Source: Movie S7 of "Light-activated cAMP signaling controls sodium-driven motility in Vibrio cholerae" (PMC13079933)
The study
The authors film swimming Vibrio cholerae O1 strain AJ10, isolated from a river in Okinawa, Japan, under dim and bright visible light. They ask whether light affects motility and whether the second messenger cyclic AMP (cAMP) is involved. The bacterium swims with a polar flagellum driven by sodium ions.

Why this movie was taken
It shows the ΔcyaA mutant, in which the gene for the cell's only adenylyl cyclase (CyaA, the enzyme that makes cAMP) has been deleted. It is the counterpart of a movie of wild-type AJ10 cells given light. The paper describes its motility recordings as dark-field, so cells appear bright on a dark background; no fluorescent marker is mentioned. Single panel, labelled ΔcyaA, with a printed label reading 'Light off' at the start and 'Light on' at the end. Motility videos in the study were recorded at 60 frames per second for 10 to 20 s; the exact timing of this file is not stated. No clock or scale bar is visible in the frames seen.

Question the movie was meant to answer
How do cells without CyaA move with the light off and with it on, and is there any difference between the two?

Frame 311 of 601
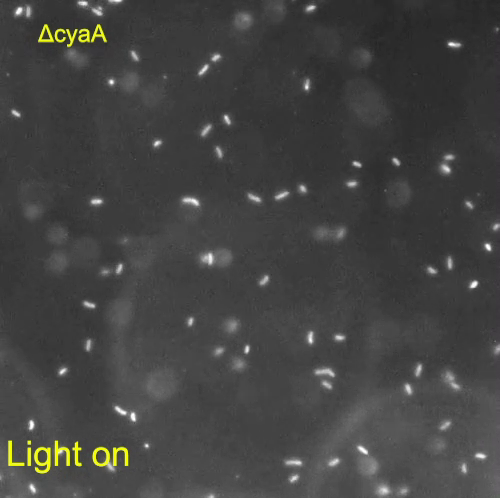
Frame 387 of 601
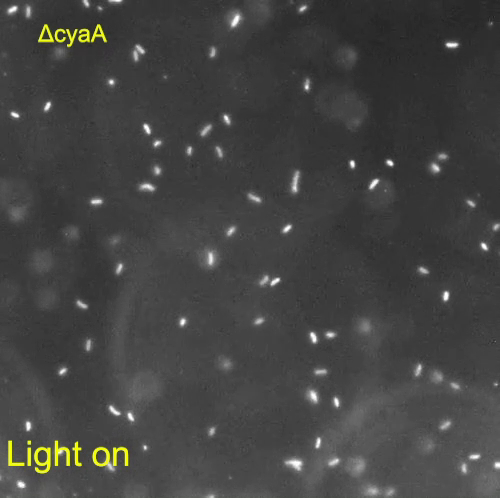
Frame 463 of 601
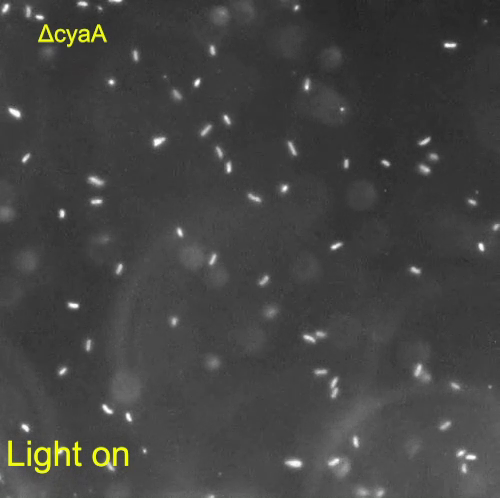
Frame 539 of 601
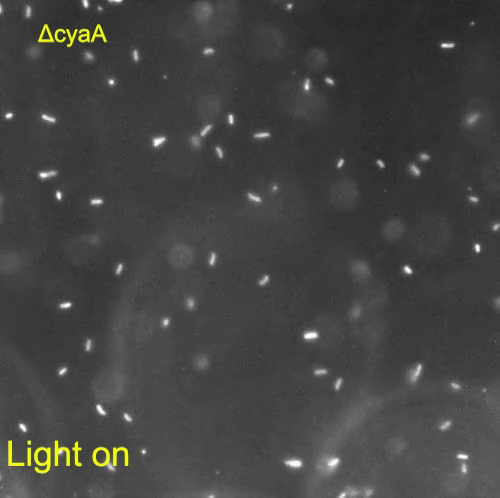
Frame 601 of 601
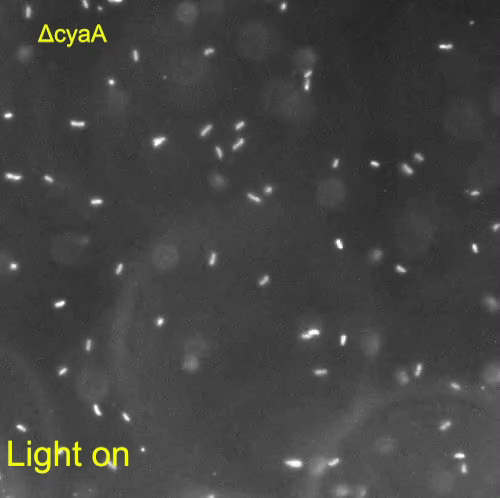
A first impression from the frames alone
A slow ΔcyaA swimmer traces most of a loop, always turning the same way. Seen: the cell heads away from its fixed partner, then up, then back across, and by the end is heading downward. Its body axis turns counterclockwise on the screen throughout, before, during and after the contact with its neighbour at about frames 343-395. From frame 412 to 601 it is free, yet goes from upright to level to tilted the other way at a fairly even rate. Rotational diffusion should wander both ways. The notes call this only a bending path. Established: a bacterium rolling close to glass feels a sideways drag and circles, and in V. alginolyticus backward swimming near a wall circles more than forward swimming. Inference: this may be a weakly driven cell held near the wall, perhaps swimming in the pulling mode for several seconds, so 'slow' may reflect wall drag or a motor state rather than a generally weak motor.

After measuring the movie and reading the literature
One slow cell turns steadily, probably against glass
One long, slow Vibrio cholerae cell lacking the cAMP-making enzyme swims a smooth counterclockwise hook with a regular wobble, most likely the familiar circling of bacteria beside glass, though its height above the glass could not be measured.

The link between this turn and the glass is untested: no height, flagellum or focal side is visible, and the one population check I could run did not hold up. What is seen is clear, but it is one cell.

After this slow cell without CyaA is free of its neighbour, frames 397-601, its axis turns 145 degrees counterclockwise at a steady rate, R2 0.98. Contact accounts for about 58 of roughly 230 degrees, and the turn before contact is less certain. The path is an open hook, not a loop, and the cell ends heading left and slightly down.

The angle is not monotonic: it carries a sawtooth of about 4 Hz at 60 fps. With the steady turn removed, its spread does not grow with time. Simulated rotational diffusion, even with wobble added, never gave both this turn and so small a residual. I read the wobble as body roll; that is inference.

The cell feels little of the leftward drift that carries others: about -0.02 px per frame against a median near -0.10, and its brightness stays nearly constant. Both fit a cell near glass. Against this, the fit also leaves a small crosswise component, and across 23 testable swimmers low drift does not reliably predict tight curving: 3 of 5 against 1 of 18 at one cut, but nothing at neighbouring cuts. I therefore hold wall circling at about 0.75, with a built-in body or flagellar asymmetry as the main rival.

Steady turning occurs in 3 of 28 tracks in this movie, two counterclockwise and one clockwise; one of these was with the light off. All usable tracks split 18 to 21. With cAMP added, 19 of 154 tracks make tight arcs, 15 clockwise. So the target's direction marks neither the mutant nor light. The wild-type movie could not be tracked. Pushing or pulling, and whether wall drag makes the cell slow, remain open; it is also longer than most swimmers.

The paper reports speed and motile fraction; the figures for this experiment, Fig. 3 and SI Fig. S2, show no turning data. Near-surface curving of V. cholerae, stronger in backward swimming, is already published, and circle handedness has been used to tell pushing from pulling in H. pylori. What remains is one well-resolved example, and a caution that some slow mutant tracks may be near-wall tracks.

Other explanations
(1) Bent body, off-axis flagellum or other built-in asymmetry curving the path without a wall: about 0.15; the body looks straight in the frames seen, but nothing measured excludes it, and the weak population link between low advection and curvature leaves room for it. (2) Rotational diffusion: about 0.03. Net 145 deg alone had p 0.0002, 0.005 and 0.045 at D 0.05, 0.1 and 0.2 rad2/s with wobble added; with residual <=6 deg none of 20,000 runs at any D. That cut is strict, since the added wobble alone gives about 5.7 deg. The empirical control was poor (8 drifters, three probably stuck). (3) Neighbour contact: gives about 58 of 230 deg, and turning stays steady afterwards; not the main cause. (4) Shear: about 0.03; the cell turns from upstream to downstream and feels little flow. (5) Drift or image rotation: most fixed rods move <0.5 px and turn only a few degrees; rejected. (6) Light response: track 18 turns the same way with light off; not supported.

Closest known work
Nearest: PMC8478464 (opened): V. cholerae forward runs curve right-handed along the chamber bottom; backward segments typically curve more near surfaces. Same kind of near-surface curving, in O395-NT at about 90 um/s. Left as new: only one slow cyaA-deleted cell whose turning is resolved alongside its wobble. PMC7834020 (opened): H. pylori near a surface, viewed from bulk fluid, pushers circle CW and pullers CCW; same mechanism, other species, with the viewing side known. PMC4624765 (opened): V. cholerae roaming and tight orbiting tracks attributed to MSHA pili-surface interactions; similar tracks, pili not tested here. PMC4438609 (abstract only): simulated wall circles with handedness set by surface slip. PMC4420032 (original roaming/orbiting paper) could not be opened.

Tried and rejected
Population handedness in S7: 18 CCW and 21 CW of 39 tracks, so no signature of the mutant. S8 leans CW (97 of 154, p 0.0016), opposite to the target. Low advection as a predictor of tight curvature: fails at two of three cuts, and the significant cut was post hoc. Curvature versus speed Spearman -0.32, p 0.05; versus length 0.27, p 0.095. Wobble as a common roll signal: the target has one of the more concentrated peaks, but other tracks peak anywhere from 0.05 to 0.23 cycles/frame, most with weak concentration, and rates may be aliased. Release soon after light-on: one event, confounded by saturation. Steady turning was screened on 28 tracks, so the target is one of the most extreme of that set. First detection run returned nothing and was repeated.

